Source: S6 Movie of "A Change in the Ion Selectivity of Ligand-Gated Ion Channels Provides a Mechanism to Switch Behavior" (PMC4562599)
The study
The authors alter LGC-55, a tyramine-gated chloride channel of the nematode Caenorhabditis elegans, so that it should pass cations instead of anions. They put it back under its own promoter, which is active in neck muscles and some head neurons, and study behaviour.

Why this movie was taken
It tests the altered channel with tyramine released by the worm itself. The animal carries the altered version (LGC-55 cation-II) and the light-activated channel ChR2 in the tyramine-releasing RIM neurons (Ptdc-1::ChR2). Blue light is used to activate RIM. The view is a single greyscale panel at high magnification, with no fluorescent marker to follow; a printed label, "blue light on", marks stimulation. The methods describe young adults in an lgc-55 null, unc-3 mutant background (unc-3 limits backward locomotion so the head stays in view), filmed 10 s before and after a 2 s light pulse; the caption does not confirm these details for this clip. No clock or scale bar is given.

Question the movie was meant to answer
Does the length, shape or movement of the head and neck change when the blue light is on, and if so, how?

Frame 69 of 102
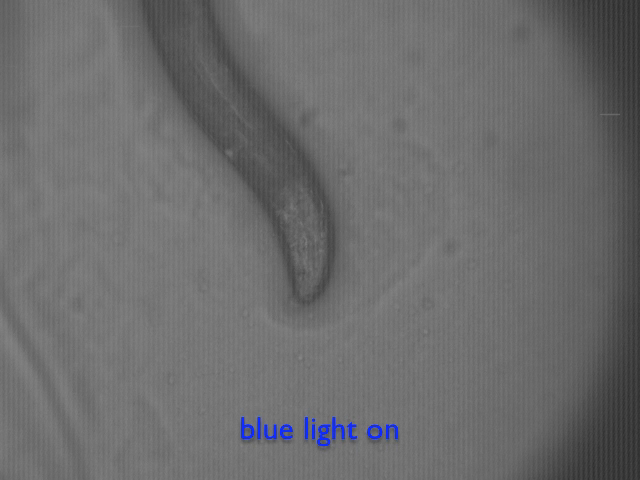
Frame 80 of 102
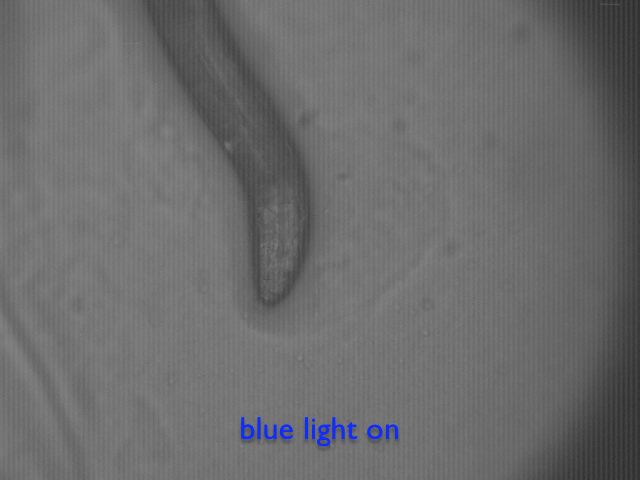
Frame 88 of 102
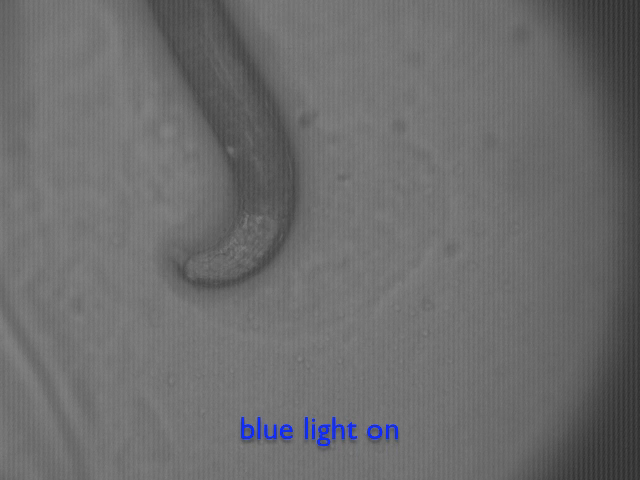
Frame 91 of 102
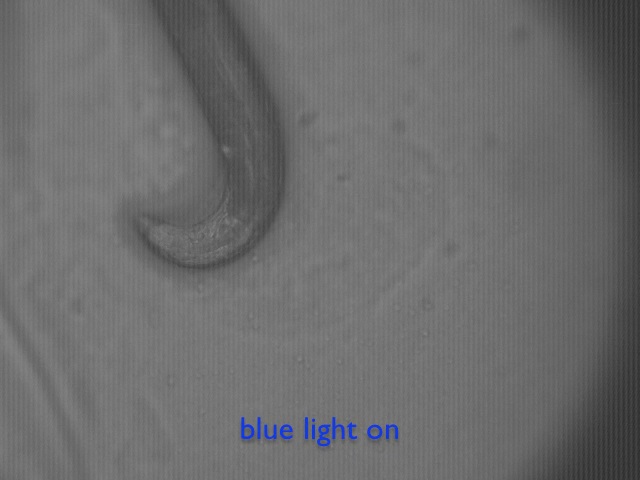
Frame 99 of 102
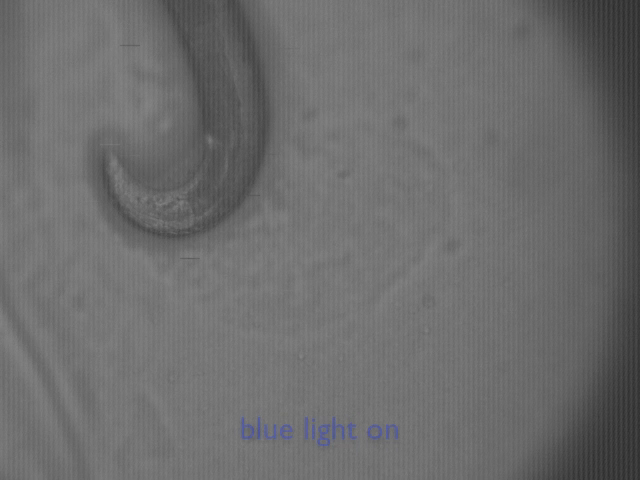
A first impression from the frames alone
The head lengthens and tapers again just as its fastest, deepest swing occurs, apparently with light still on. Seen: the blunt form persists to about frame 88; between 88 and 91 the head whips into a tight hook and also becomes longer and pointed. The field stays bright although the label later fades. Inference: the coincidence suggests that shared contraction on both sides had been resisting bending, and that its release let one side stretch. Receptor or ChR2 desensitisation, tyramine depletion, or active inhibition of one side could each release it. The nose also looks blurred or haloed at 88, so its return to focus could mimic lengthening.

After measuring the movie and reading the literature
Shortened worm neck re-lengthens on one side
In the one worm filmed, a neck shortened by light-driven release of tyramine became long and pointed again during and just after a deep head swing, while the light still appeared to be on, mainly because the outer side of the bend stretched; the cause is untested and a blurred nose tip leaves the exact timing uncertain.

This is one event in one worm (1 of 1). The tests that would settle it, namely repeat trials, three-dimensional imaging, muscle calcium and a light record, cannot be run on this clip. One test I added came out partly against the finding: with one automatic tip rule for all frames, most lengthening follows the fastest swing instead of coinciding with it.

What is seen. The file has only 28 distinct images; 84, 88, 91, 95 and 99 are successive. From a body spot to the nose, the neck shortens from about 209 px at light onset to 176-182 px at frames 65-84, then measures 185, 197, 216 and 215 px at 88, 91, 95 and 99. The early loss, about 13-16%, is close to the paper's mean of about 12%. Slenderness falls and returns in step. The nose makes its largest step, about 75 px, between 88 and 91, but the gain in length is about 12 px there and 19 px in the next step.

The sides differ: the concave side stays at 134-153 px while the convex side grows from 198 to about 250 px, close to the convex side at onset.

Field brightness never drops before the clip ends. In S5 the same measure detects light-off clearly, 11 frames after the label starts fading. So recovery overlaps the label's fade but precedes any detectable light-off.

What counts against it. Frame 88 has a blurred point beyond the blunt tip, which could add 16 px and move the start earlier. Width near the nose scarcely changes. A second landmark, the pale-head boundary, showed no re-lengthening, though it was too noisy to trust. Tilt or focus of the nose therefore remains a live rival. The idea that contraction resisted bending is not supported, since bend grew from 84 to 119 degrees with almost no length change.

What is untested. That convex-side muscle relaxed is an inference, and why it did so is unknown. The slow decay of cation-II current and the steady neck of the S5 animal in light argue only weakly against channel desensitisation, ChR2 desensitisation or tyramine depletion.

The source paper compares stills before and during light and, in what I read, gives no recovery or time course. The nearest known result is poorly maintained light-driven contraction in some muscle mutants. What is left is a modest single case of one-sided re-lengthening.

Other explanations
(1) Focus, roll or pitch of the nose. For: blurred point at 88, change of focal appearance after 88, near-nose width unchanged. Against: neck width and slenderness change with length at near-constant area, and a single tip rule still shows the return. Not excluded without 3D imaging. About 25% as main cause.
(2) Light-off. For: label fade begins at 91, the image where lengthening becomes clear. Against: brightness does not drop, and S5 shows a drop is detectable. About 7%.
(3) Bend-dependent tracing bias. For: the longest values occur at the largest bends. Against: frames 28 and 88 have similar bends (about 115 and 119 degrees) but rim-rule lengths of 203 and 185 px. About 8%.

Possible causes within the best explanation, all untested here:
(a) Cation-II desensitisation: currents decay slowly over about 1.5 s after a short pulse in Fig 1C, weakly against; though S1 Fig traces show visible decay and long exposure was not tested.
(b) ChR2 desensitisation or tyramine depletion: S5 neck length looks steady, about 119-126 px by eye, from 35 to 110 in light, weakly against; different genotype, n = 1.
(c) Head-circuit inhibition or loss of drive on one side: compatible, no direct evidence.

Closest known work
Nearest known: PMC4731793 (passages read): ChR2-driven whole-body contraction lasts through 15 s of light in wild type but is poorly held in lev-11 and unc-22 mutants. Same kind: contraction lost during light. Differs: acetylcholine motor-neuron drive, whole body, no one-sided release.
PMC4562599 (source, passages and figures): same clip and contraction; no re-extension.
PMC3614513 (passages read): tyramine acts through fast LGC-55 and slower SER-2, which eases a deep ventral turn. Native channel; no neck length.
PMC8932558 (passages read): RIM also uses FLP-18, which promotes head bending through muscle NPR-5. Native channel; no neck length.
PMC5794093 (passages read): channelrhodopsin desensitisation can weaken long stimulation.
PMC4854516 (passages read): SMD and RME neurons set head-bend size.
Left as new: only that, in one worm with the cation channel, the neck re-lengthened on the convex side before detectable light-off.

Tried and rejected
Threshold segmentation followed the halo. The pale/dark head boundary as second landmark jumped between 106 and 138 px; by that measure there was no re-lengthening (124 at 84; 106, 119, 113, 109 at 88-99), which counts against the finding but is too noisy to decide. The pale-end rule failed at frame 73 (142 px). Widths at fixed distance from the nose were replaced by widths at a fraction of neck length. Label opacity was rejected as a light clock. No frame rate is known, so no seconds are given for the clip. S2 and S4 were too coarse.

